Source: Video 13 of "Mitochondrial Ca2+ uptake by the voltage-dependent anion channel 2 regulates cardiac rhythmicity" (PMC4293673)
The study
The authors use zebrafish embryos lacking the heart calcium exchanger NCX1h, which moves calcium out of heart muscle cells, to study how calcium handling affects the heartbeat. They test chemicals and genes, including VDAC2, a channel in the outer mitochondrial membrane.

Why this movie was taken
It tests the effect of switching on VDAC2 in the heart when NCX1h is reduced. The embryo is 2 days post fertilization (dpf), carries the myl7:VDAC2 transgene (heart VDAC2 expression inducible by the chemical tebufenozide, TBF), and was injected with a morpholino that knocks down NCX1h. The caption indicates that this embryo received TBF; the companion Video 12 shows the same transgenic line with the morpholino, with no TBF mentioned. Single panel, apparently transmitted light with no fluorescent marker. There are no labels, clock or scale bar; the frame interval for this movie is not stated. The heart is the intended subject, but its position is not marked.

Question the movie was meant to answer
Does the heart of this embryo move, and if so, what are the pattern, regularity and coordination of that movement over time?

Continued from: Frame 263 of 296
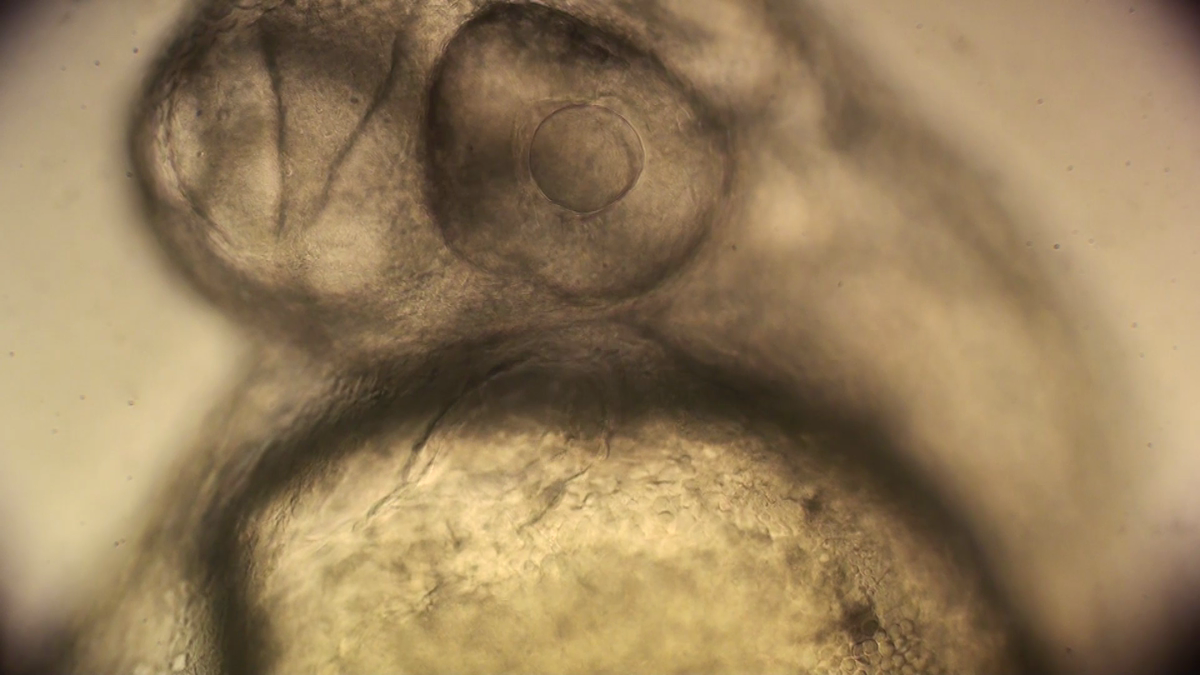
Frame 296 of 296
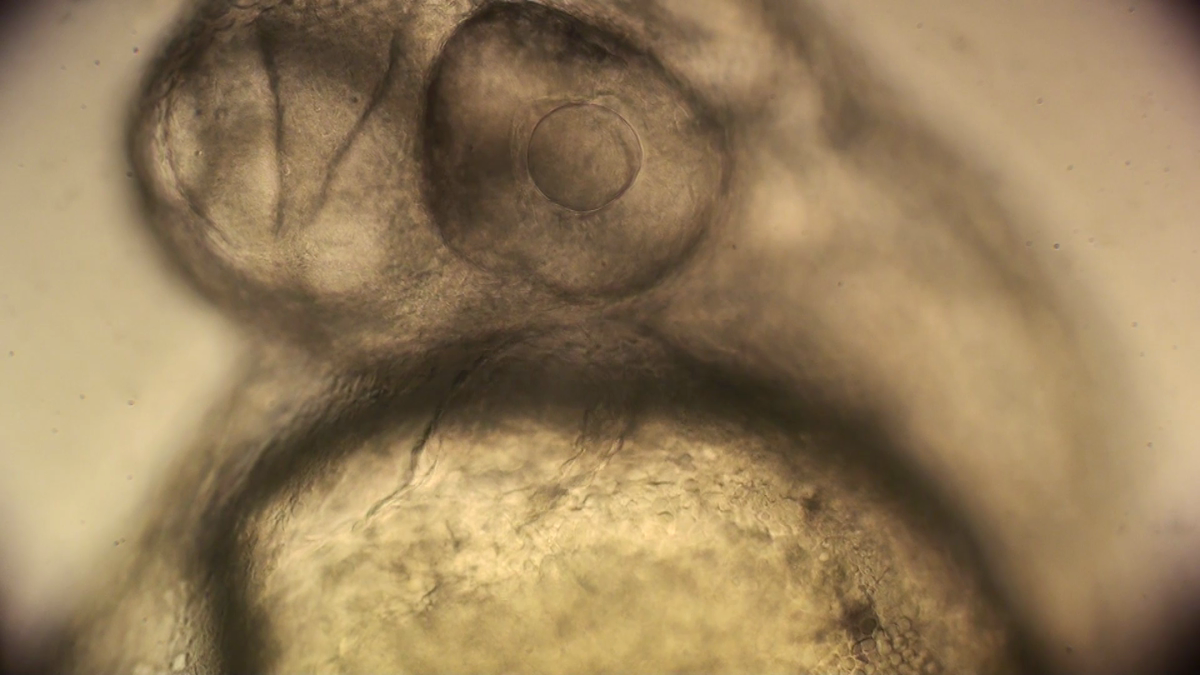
The heart ends the movie still beating in order and at its slowest pace, caught early in another contraction. A contraction starts at the yolk end near frame 270, climbs into the cleft over about five frames, and leaves the wall as a straight slant while its cleft end fades. A rounded edge then returns as the chamber refills, and the full bow builds over roughly ten to twelve frames. In the last two frames the yolk end steps inward again, 25 frames after it last did so.

The slowing thus continues, and the climb toward the head now takes longer than the three frames it took at the start. Pacemaker firing and conduction may be slowing together, as cooling could cause, but the cleft timing is approximate. The wall's travel stays nearly full, so the muscle is not visibly failing.

Repeated, wave-like beats without patchy twitching suggest that the muscle cells keep clearing calcium and conducting together, the opposite of the fibrillation known from NCX1h loss. That fits VDAC2 rescue, probably by aiding mitochondrial uptake, but ventricular coordination remains unresolved and cause rests on the embryo without TBF.

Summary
In the zebrafish heart, an electrical wave triggers calcium release, myofilaments shorten, and the muscle must clear calcium before it can relax. NCX1h loss hampers that clearance; VDAC2 is expected to compensate by aiding calcium entry into mitochondria, a step this movie cannot show. The visible chamber, probably the atrium, fills over frames 1–9, contracts over frames 10–15 and is relaxing by frame 20. Fourteen contractions run to completion across the movie and a fifteenth begins in the last frames; none is skipped. Each starts at the yolk end of the wall, climbs into the cleft below the head in about three to five frames, and relaxes in the same order, with the outward bow returning slowly. The beat lengthens from about 18 frames at the start to 20 midway and 25 at the end. The near wall keeps nearly the same travel, and the chamber narrows by roughly a third at each beat. Frame numbers are the only clock, so no heart rate can be given.

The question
Yes, the heart moves, in a repeated, coordinated beat that gradually slows. Coordination is clear in one chamber: every beat follows the same order along the wall, and the opposite wall closes a frame or two later. Rhythm is even from one beat to the next but not constant, since the interval grows by about a third. The companion embryo without TBF (Video 12) shows the same chamber with both walls nearly still, apart from small, irregular, local movements that do not cross the chamber. The contrast fits VDAC2 rescue, but it is one embryo of each kind. In related work, inducing VDAC2 with TBF restored contractions in about half of NCX1h mutant hearts, against about 14% of vehicle-treated transgenic mutants (PMC8416314). The ventricle could not be identified and blood flow was not seen, so beating between chambers and pumping remain untested.

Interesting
1. The contraction travels from the yolk (venous) end toward the head, suggesting a preserved pacemaker and electrical coupling. Fairly sure, because the order recurs in every beat; fading in the cleft makes the exact lag approximate. Optical mapping with a heart calcium or voltage reporter, with and without TBF, would test it.

2. The beat slows from about 18 to 25 frames. Most of the added time is spent relaxed and full, while the contracted time hardly changes, so uneven frame timing alone is unlikely. The climb along the wall also seems to lengthen, from about three to five frames. Cooling, which slows embryonic hearts (PMC2291041), anaesthetic if used, or pacemaker cells short of NCX1h could explain it. Sure of the slowing in frames, unsure of the cause. Time-stamped recordings at controlled temperature, including uninjected siblings, would separate these.

3. The wall moves inward quickly and returns slowly, with its yolk end easing outward several frames before its cleft end. Calcium clearance could limit relaxation, or slow venous filling could set the pace. Sure of the asymmetry, unsure of its cause. Cytosolic and mitochondrial calcium sensors, compared with wall motion while mitochondrial uptake is blocked, would help decide.

